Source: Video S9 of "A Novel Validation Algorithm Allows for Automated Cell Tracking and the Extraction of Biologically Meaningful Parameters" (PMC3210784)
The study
The authors develop software that follows unlabelled cells through time-lapse micrographs and checks the resulting cell paths for errors, then use it to measure properties of cell cultures.

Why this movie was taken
It is position 5 of 10 manually chosen positions in one dish, filmed to test reproducibility between positions. The cells are adult stem cells from the exocrine pancreas of rat, passage 31, untreated, adherent on polystyrene in serum-containing medium at 37°C. There is no stain or fluorescent marker: grey values are transmitted-light contrast, and cells appear bright on a grey background. A 4x phase-contrast objective was used; whether this movie is phase contrast or oblique illumination is not stated. Single panel, no clock or scale bar. The experiment covered about three days in 428 frames; the interval for this data set is not given (other sets used 10 or 15 min). Original pixels were 1.6 µm; the movie appears downsized.

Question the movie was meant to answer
How do the number, size, shape, arrangement and behaviour of the cells in this field change, if at all, over the recording?

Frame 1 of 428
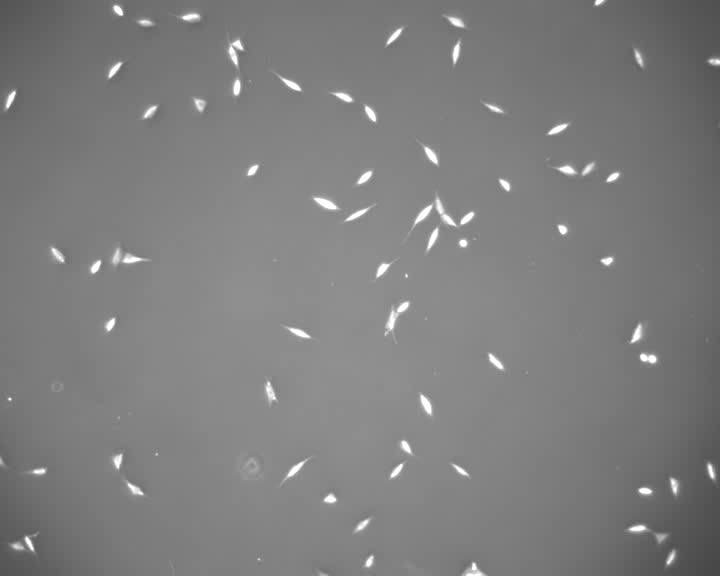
These are adult stem cells from rat exocrine pancreas, a mesenchymal-like population that grips serum-coated polystyrene through integrin adhesions. In cells of this type, actin-driven protrusion at one end and actomyosin retraction at the other move the body along its long axis. Before dividing, such a cell loosens its adhesions and rounds up, then splits and respreads as two daughters. With serum supplying growth factors and no treatment applied, the recording tests how proliferation, migration and crowding play out over about three days, and whether this position behaves like the others in the dish.

The culture now is sparse: roughly 70 cells lie scattered singly or in small loose groups, with most of the plastic free, so contact should restrain few of them. Most are spindle-shaped and some draw out a thin process at one or both ends, showing that they are attached and polarized, without a shared orientation. A few are broader or triangular, probably spread in several directions. Two touching, compact round cells near the right side are probably daughters at the end of division, which suggests the population is already cycling. A lone round cell beside the central cluster could be entering mitosis or dying; one frame cannot distinguish these, nor show migration.

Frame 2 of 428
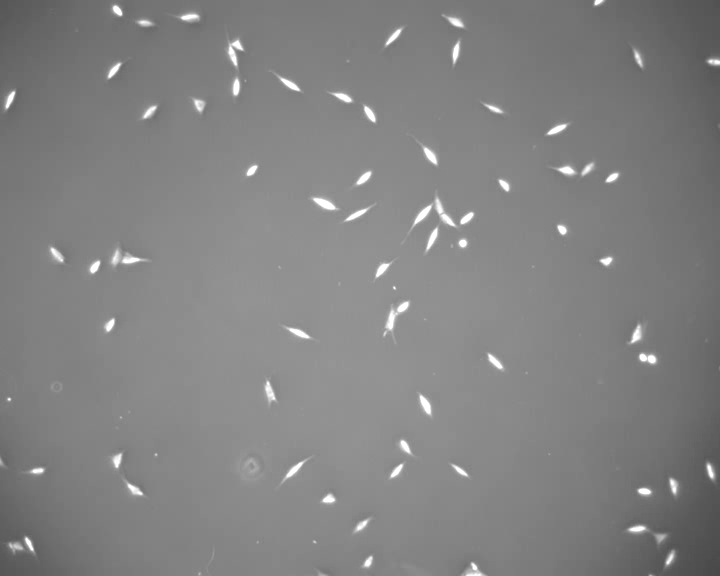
The culture is essentially unchanged: over what is probably about 10 minutes (three days spread over 428 frames), the cells keep their positions relative to their neighbours and stay attached and polarized. A slight common displacement of the whole field is stage or image shift, not migration. Their bodies therefore move slowly compared with this interval, as expected when advancing requires adhesions to form at one end and release at the other.

The thin processes can change faster. The spindle cell above the central cluster shows a longer, fainter process trailing away from its body, probably through local protrusion or stretching of an attached tail; one step cannot tell which end leads. The touching round pair has not yet begun to respread, which still fits recent division. The lone round cell also remains round, without a furrow or fragmentation, so mitosis and death both remain possible.

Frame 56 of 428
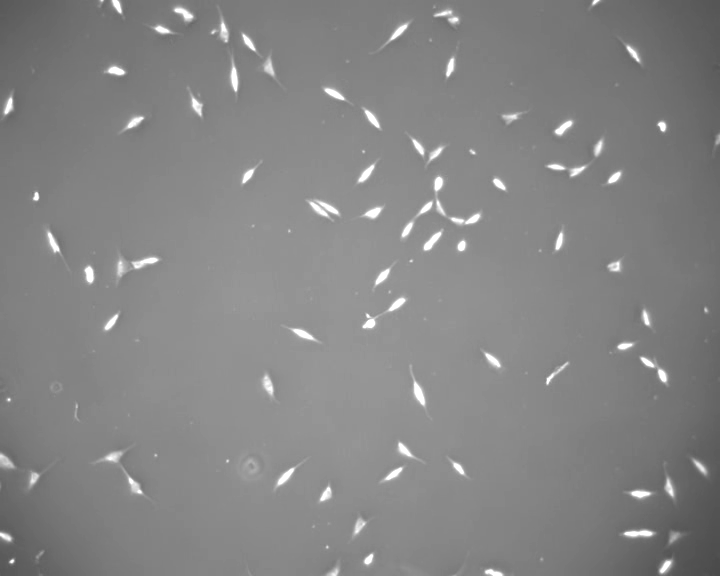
The population is proliferating: over roughly nine hours (at the assumed interval), several cells divide and the count rises to about 85–90. The large spindle cell left of the central cluster shortens, becomes two-lobed, then respreads as two slim, parallel daughters. The tailed cell above the cluster loses its process, splits and becomes a V-shaped pair. These shapes fit adhesion loosening, actomyosin-driven cleavage and integrin-based respreading; rounding and cleavage are quick, while respreading takes hours.

The round pair near the right side has separated and elongated, confirming recent daughters. The lone round cell stays compact without dividing or fragmenting, far too long for normal mitosis, so it is probably poorly spread, arrested or dying.

Most other cells travel only a few body lengths or less, so siblings stay close and division builds loose local groups, some bridged by thin processes. Small bright bodies that appear only briefly on open plastic are probably drifting cells or debris, not daughters.

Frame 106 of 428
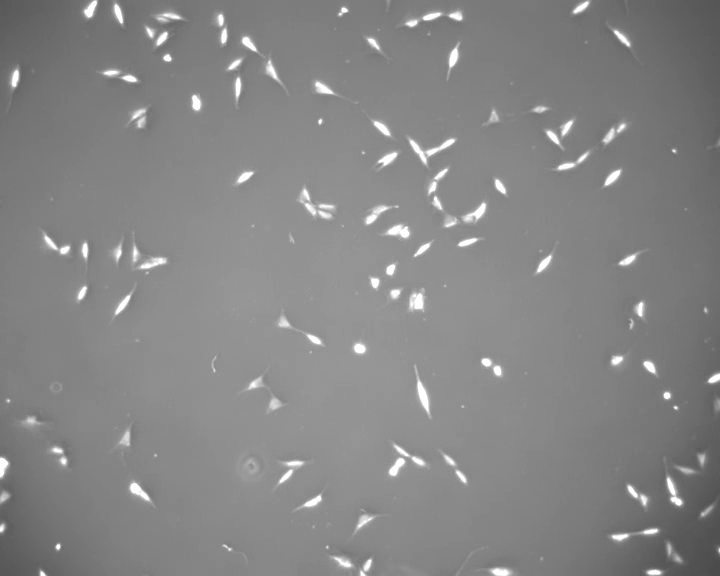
The culture is now dividing briskly: in roughly eight hours at the assumed interval, about 85–90 cells become around 120, mostly through visible divisions rather than arrivals. The isolated spindle below and to the right of the central cluster rounds up late in the interval and within about an hour is two round daughters. An earlier division, left of the large two-tailed spindle, shows the next step: its daughters flatten into broad, fainter triangles, probably as new integrin adhesions and lamellipodia pull them thin. That large spindle has not divided, so the cells are not synchronized. The cell below it to the left was still a spindle 40 minutes earlier; it became a sphere and is already two-lobed, so it is probably cleaving.

The lone round cell beside the cluster has elongated into a spindle, so it is viable and my reading of it as arrested or dying was wrong. In contrast, the lower daughter of the early pair near the right side loses its spindle shape and stays compact, long after its own birth and without dividing, while its sister remains spread.

The cluster's branching chain has rearranged into an open arc, suggesting that end-to-end contacts are remodelled as cells crawl. Much plastic remains free, consistent with little crowding restraint yet.

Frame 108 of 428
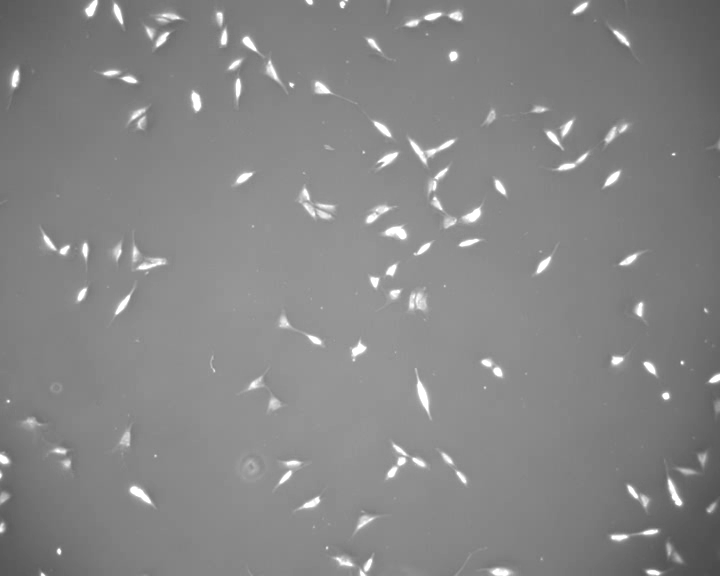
Individual cells are now visibly moving through the division cycle, while the population hardly changes over what is probably 20 minutes. The isolated spindle below the short chain at the top edge draws in its tail, shortens, then becomes a smooth bright sphere, consistent with mitotic entry: adhesions are dismantled while cortical actomyosin tension and internal pressure round the cell. The two-lobed cell below and left of the large spindle resolves into two separate bodies, supporting the earlier reading of mitosis and probably marking cytokinesis.

Other cells are flattening. The brightest cell at the lower edge of the central cluster thins and dims beside its parallel neighbour, and a compact pair near the left edge extends processes, probably daughters rebuilding adhesions.

The lone round cell up and left of the large spindle turns irregular and knobbly; respreading, blebbing during division and early death all remain possible. Most other cells barely move, so rounding and cleavage clearly outpace migration.

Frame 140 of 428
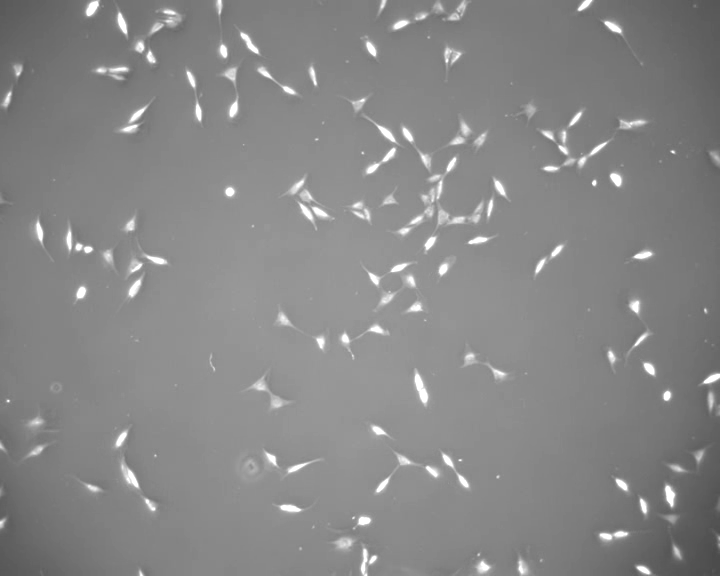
Many cells are dividing, and several run through the whole sequence in about five hours (assumed interval), bringing the population to roughly 155. The isolated spindle right of the central cluster is a sphere within the first hour, and two flat, faint daughters an hour later. These separate and narrow over some three hours into bright spindles aligned end to end, so adhesion and polarity take longer to rebuild than cleavage takes.

The sphere below the top edge becomes a spread triangular pair, confirming mitosis. The knobbly cell becomes two daughters joined by a thin process, so its irregular shape was probably late division rather than death. The large two-tailed spindle also rounds, then pinches into two lobes. Unlike the others, its halves do not move apart: the cell lengthens again as one body with only a seam across it, either two daughters still in line or cleavage that has stalled.

Divisions and crawling have turned the central arc into a denser branched network, but single cells still have free plastic. Two round cells toward the right side persist for hours without dividing, too long for routine mitosis; one is a daughter of the pair present at the start. Delay, poor attachment or death remain possible.

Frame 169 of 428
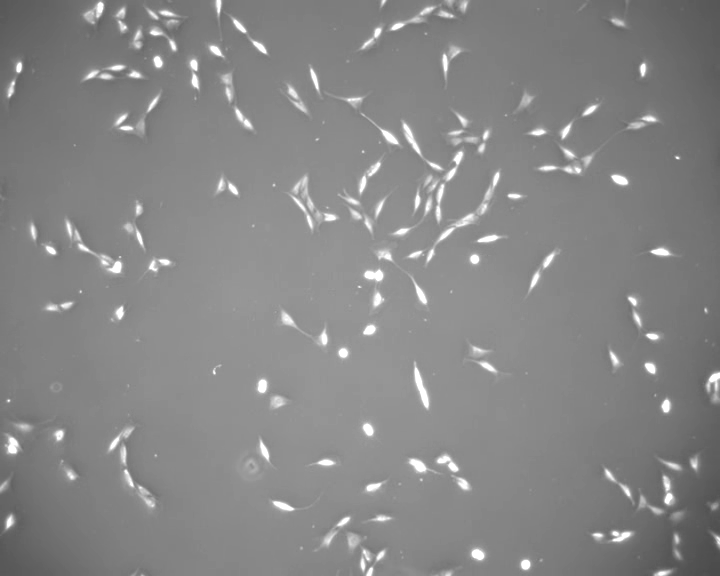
Proliferation continues without visible slowing, and the population reaches roughly 195 over about five hours (assumed interval). The lone sphere left of the central cluster divides within about 100 minutes, and its daughters spread, then narrow into spindles. A spindle at the right end of the cluster's arc rounds and is two cells within about an hour; one daughter stays with the arc while the other moves a short way off. Above the cluster, three neighbours round and divide one after another within about an hour and a half, perhaps relatives with similar cycle timing.

The large spindle that had pinched into two lobes now behaves as one cell: the seam across it fades over about two to three hours and it becomes a single long, thick spindle. Its cleavage furrow may have regressed, leaving a binucleate cell, although two overlapping daughters would look alike here.

About ten cells are now round or compact, many probably in mitosis. One crawled along the cluster's lower edge before becoming a sphere, so it loosened its adhesions late.

Between divisions, cluster cells elongate and line up into curved, parallel strands, probably guided by contact with neighbours. The Y-shaped group near the lower edge breaks up as cells in it round, so contacts remain reversible. Two compact cells toward the right side still have not divided, making arrest or poor spreading likelier than slow mitosis.

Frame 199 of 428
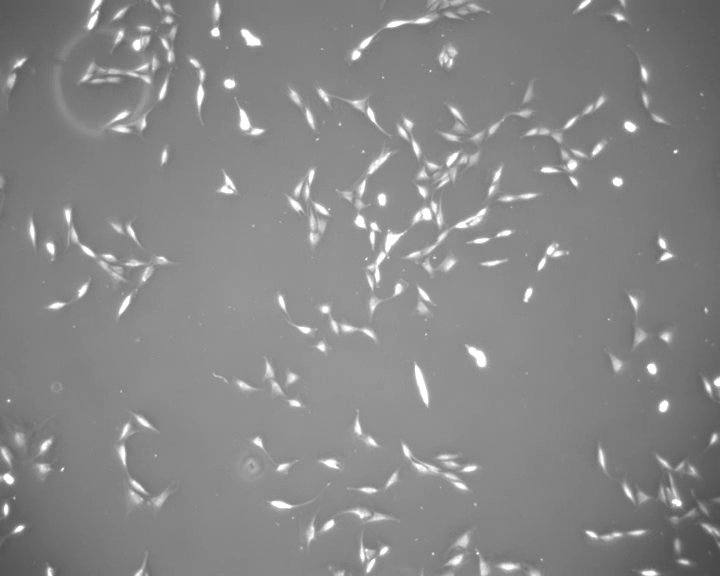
Proliferation is still brisk: in about five hours (assumed interval) the population rises from around 195 to roughly 250, and nearly all the spheres below the central cluster become spread daughters. The cell trailing a long tail from the cluster's lower edge retracts it, rounds and becomes two daughters in under two hours, so adhesion release and cleavage remain fast beside respreading.

Sisters keep similar cell-cycle timing. The end-to-end sister spindles right of the cluster round within an hour of each other and both split, and the flat pair below them rounds only about 30 minutes apart and contracts into touching bright bodies. The first pair was born around frame 116 and the second around frame 103, giving cycles of roughly 13 and 16 hours from one rounding to the next.

Daughters below the cluster link into a strand joining it, so division and crawling extend the network. The thick spindle below it neither moves nor divides, and two compact cells toward the right side remain undivided, probably arrested or poorly attached. Free plastic persists, with no visible sign of crowding restraint.

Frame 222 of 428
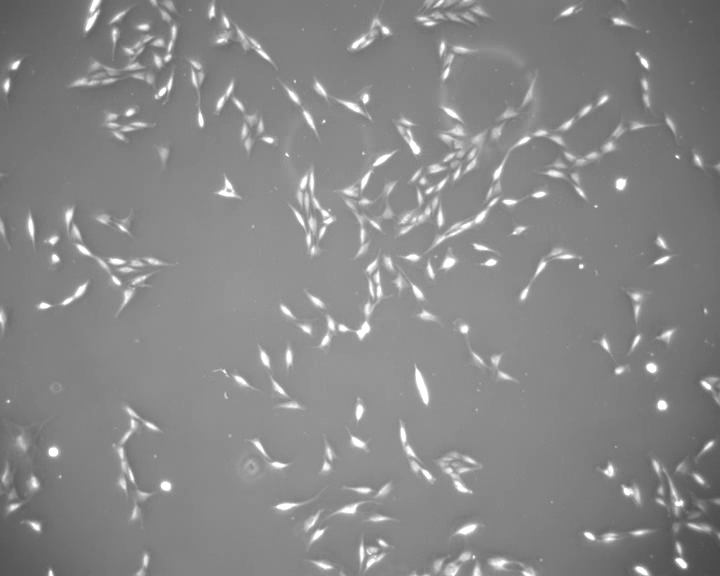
Division continues in family-sized bursts, taking the population from around 250 to roughly 305 in about four hours (assumed interval). Above and left of the central cluster, two neighbours contract into touching bright bodies, become about four small cells some 40 minutes later, then spread into a star-shaped group. The paired body above and right of the thick spindle likewise becomes four cells that crawl apart into a chain. This strengthens the reading that sisters keep similar timing; in many other cell types sisters also have similar cycle lengths, perhaps because they inherit the same regulators (PMC7018508).

In the compact parallel group left of the cluster, two spheres flatten within about two hours and slot in beside their neighbours, so contact does not stop cells there from rounding and respreading. Within the cluster, slimmer cells pack side by side in oblique rows, probably guided by neighbours, and a new strand links it to the group below.

The thick spindle and two compact cells toward the lower right remain undivided, a small non-cycling minority. Open plastic remains, and growth is not visibly slowing.

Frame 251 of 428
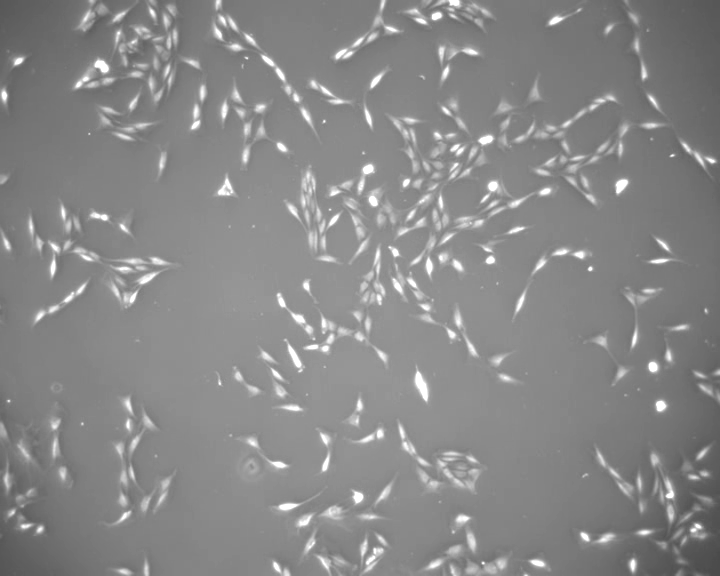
The population is still growing through clustered divisions, from about 305 to roughly 385 cells in about five hours (assumed interval). In the strand hanging below the central cluster, several neighbours round within about an hour of each other, become a clump of small bright bodies, then flatten into a packed patch. The cells to its left contract and split at nearly the same time. Beside the strand, the two daughters of the tailed cell, born around frame 178, round within about ten minutes of each other and divide. Their cycle lasted only 10–11 hours, shorter than the 13–16 hours of the earlier pairs, so cycle length differs between families more than between these sisters.

Contact still does not block mitosis. Cells at the top of the parallel group round and reflatten within about 1.5 hours, and new spheres appear inside the cluster. One forms from a strand cell and opens a gap there, so rounding probably breaks neighbour contacts temporarily.

Toward the lower right, a triangular cell becomes two spindles beside the two persistent spheres. These two are the sisters born just before the recording began, and neither has divided since, so their failure is probably intrinsic or inherited rather than local. The thick spindle remains undivided, and open plastic persists.

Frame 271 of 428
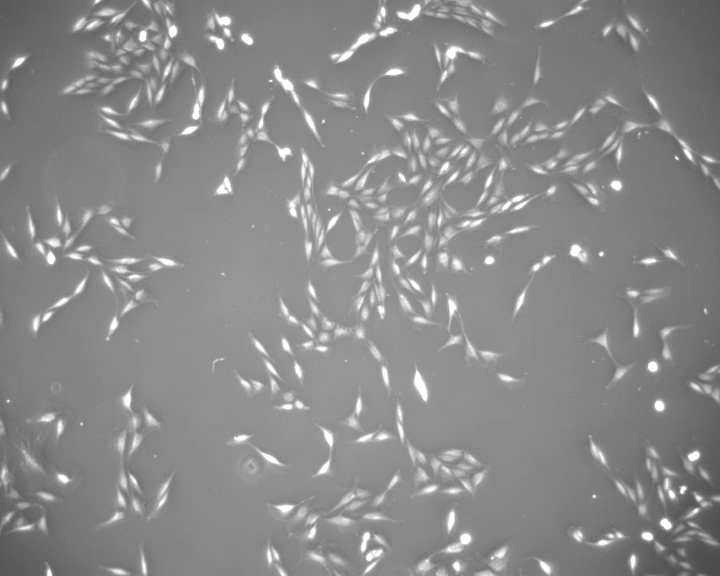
The population keeps growing, to roughly 450 cells in about three hours (assumed interval), and division is now visibly remodelling the network. At the upper left of the central cluster, one sphere becomes two cells within about 30 minutes. They spread into a curved strand that joins the cluster's upper part and borders an open space. Three nearby cells then round almost together and have largely flattened about 1.5 hours later, so crowding still does not stop mitosis here.

Rounding also breaks links. Upper cells of the long chain left of the cluster contract into spheres, and the chain separates; a cell near the end of the hooked chain to the right also rounds up, and the chain parts there. Loss of adhesion and cortical tension probably weaken these end-to-end contacts.

New spheres appear in the lower-right colony. In contrast, the thick spindle, the two persistent spheres and a compact cell just below the cluster remain undivided; this last one outlasts its neighbours' mitoses and may be arrested or poorly attached.

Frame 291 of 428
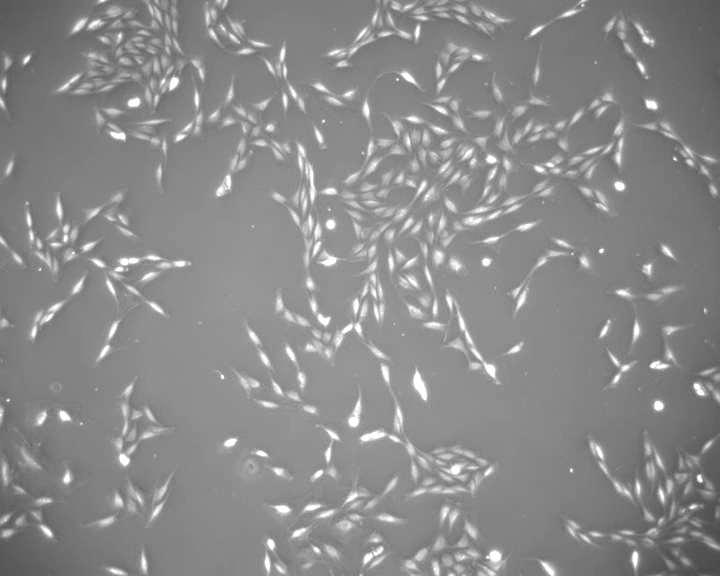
The population keeps dividing in local bursts, reaching roughly 530 cells in just over three hours (assumed interval). In the compact colony below and right of the thick spindle, several edge cells round within about an hour; within another hour or so most have reflattened, leaving it more tightly packed. Contact there has not stopped the cycle, and the near-synchrony suggests related cells.

Two triangular neighbours toward the lower right divide in sequence: the upper rounds first and becomes two slender cells, then the lower follows within about an hour. Their connecting process persists while the upper cell rounds, so detachment is incomplete during mitotic entry.

The upper of the two persistent spheres becomes irregular and elongates. It is therefore not permanently arrested in a rounded state; it spreads again without visibly dividing, so a block to division, if there is one, does not depend on being round. The lower sphere, thick spindle and compact cell below the cluster remain unchanged.

Some openings inside the central cluster narrow as cells align across them, though open plastic outside persists.

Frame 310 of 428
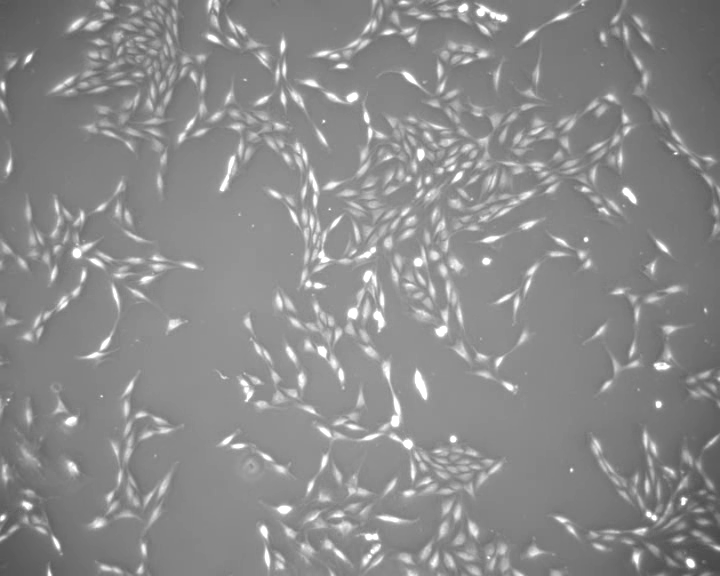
The central cluster goes through a sharp mitotic wave, taking the population to roughly 620 cells in about three hours (assumed interval). Within half an hour about ten cells in its upper part become spheres; most are paired or reflattening half an hour later. Two neighbouring spheres in its lower lobe become two pairs of slim daughters that pack into oblique rows, so crowded cells still find room to divide and respread. A second group of spheres then forms along the cluster's lower strands, and a row appears in the top-edge colony, consistent with relatives keeping similar timing.

In the short hooked chain right of the cluster, the lower end cell rounds and splits within about an hour; the opposite end rounds and splits about an hour later, so timing can differ between neighbours.

The sphere to the right of this chain and the cluster stretches into a thick, bright body without clearly separating, perhaps delayed cytokinesis or respreading without division. The lower persistent sphere shrinks, making death likelier than mere arrest. The thick spindle and the compact cell below the cluster remain undivided.

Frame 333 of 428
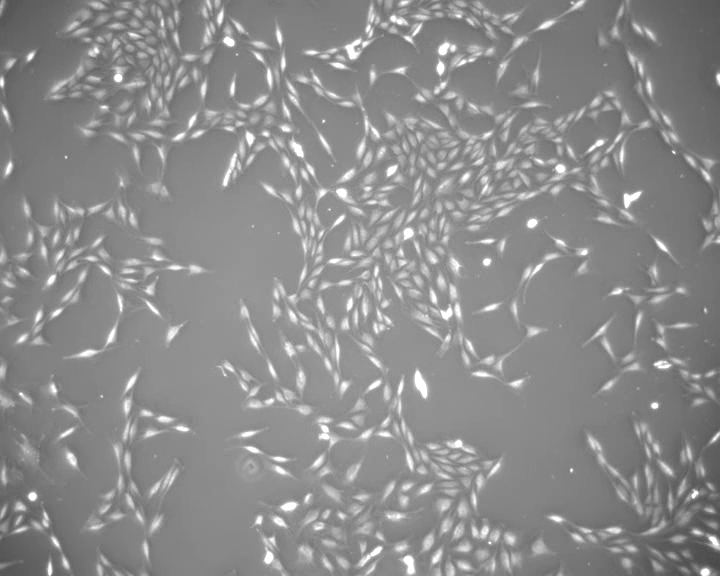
The mitotic wave is now moving from one family to the next, and the population reaches roughly 725 cells in almost four hours (assumed interval). Spheres in the cluster's lower strands mostly flatten within about 40 minutes, and their slim daughters align in tight oblique rows. Rounding then appears along the cluster's middle, in the upper-left colony, and about an hour later in its right arm, the top-edge colony and the upper chain. Inherited cycle timing explains this better than a spreading signal, since separated groups round together.

Of two end-to-end spindles right of the cluster, one rounds and splits in under an hour and a half, while the other is the sphere there now, so neighbours can drift out of step.

The thick, stretched body to the right attempts to part and fails. It becomes a dumbbell, and for about an hour a sphere and a fan-shaped half hang together by a thin neck; then the halves rejoin as one forked body. A cleavage furrow that regressed would do this, although a long-rounded cell pulling on uneven attachments could look similar.

Central cells look smaller and more closely packed, yet still divide: crowding reshapes them without visibly arresting them. The thick spindle, the compact cell below the cluster and the shrunken sphere remain undivided.

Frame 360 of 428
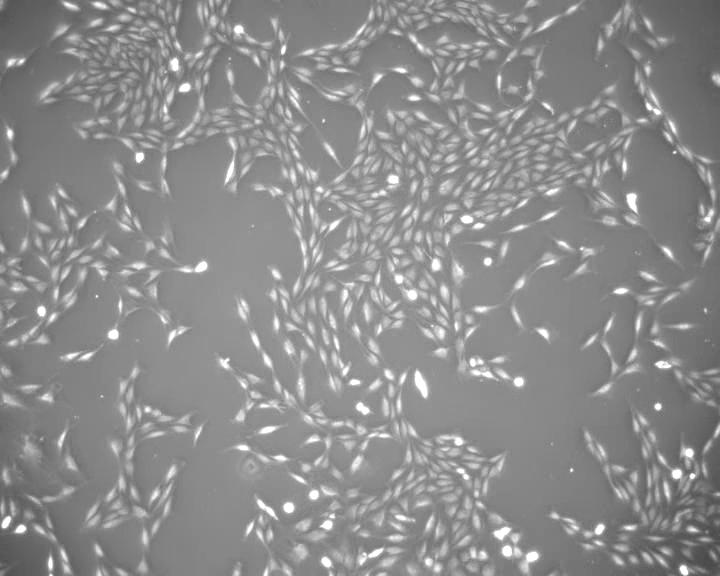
The mitotic wave has moved into the outer families, taking the population from about 725 to roughly 900 cells in about 4.5 hours (assumed interval). In the colony below the thick spindle, a row of cells along its upper edge rounds nearly together and has mostly reflattened within about an hour and a half. More cells then round along its right side and lower left. The broad, pale cells there give way to smaller, slimmer ones, probably because successive divisions share the area among more cells. The upper-left colony does the same, ending as a tight, curving array.

Isolated cells at the left colony's edge also round, so mitosis does not depend on crowding. The sphere right of the cluster becomes two spindles, confirming its division.

The body to the right that nearly parted loses its fork and stays a single cell, so its halves have remained joined. The thick spindle, the compact cell below the cluster and the shrunken sphere remain undivided. Even dense regions still cycle, while open plastic persists.

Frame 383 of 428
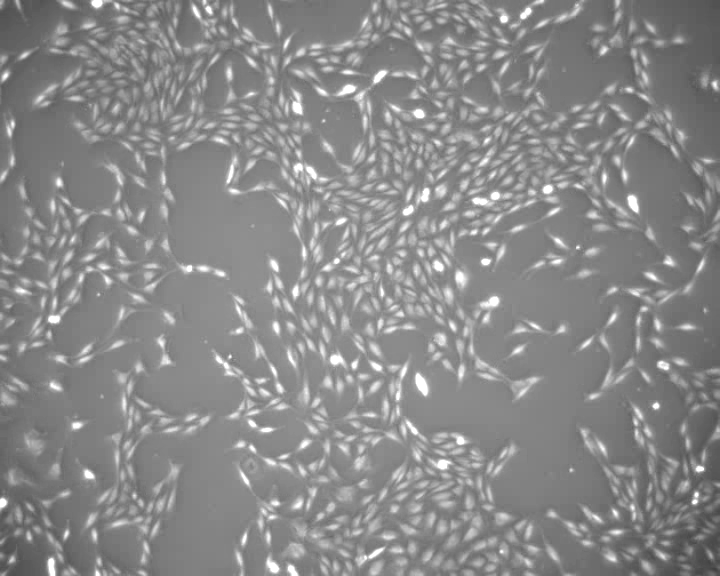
Division continues in both dense and open regions, taking the population from about 900 to roughly 1,000 cells in almost four hours (assumed interval), with no clear contact arrest. The strand left of the cluster's lower lobe shows another family burst: several cells round within about an hour, become a beaded row, then narrow into spindles. A group in the lower-right colony rounds later and has mostly elongated again within about 1.5 hours.

The lower cell of the hooked chain right of the cluster rounds and becomes two aligned daughters in about 40 minutes. They then spread and move apart over about two hours, so division helps scatter cells as it breaks up this chain.

The body to the right that nearly parted forks again, then contracts and elongates without separating or rounding, so this is changing attachment rather than a second division attempt. One sphere near the cluster's right edge stays round throughout, suggesting delay or poor attachment. The thick spindle, compact cell and shrunken sphere remain undivided.

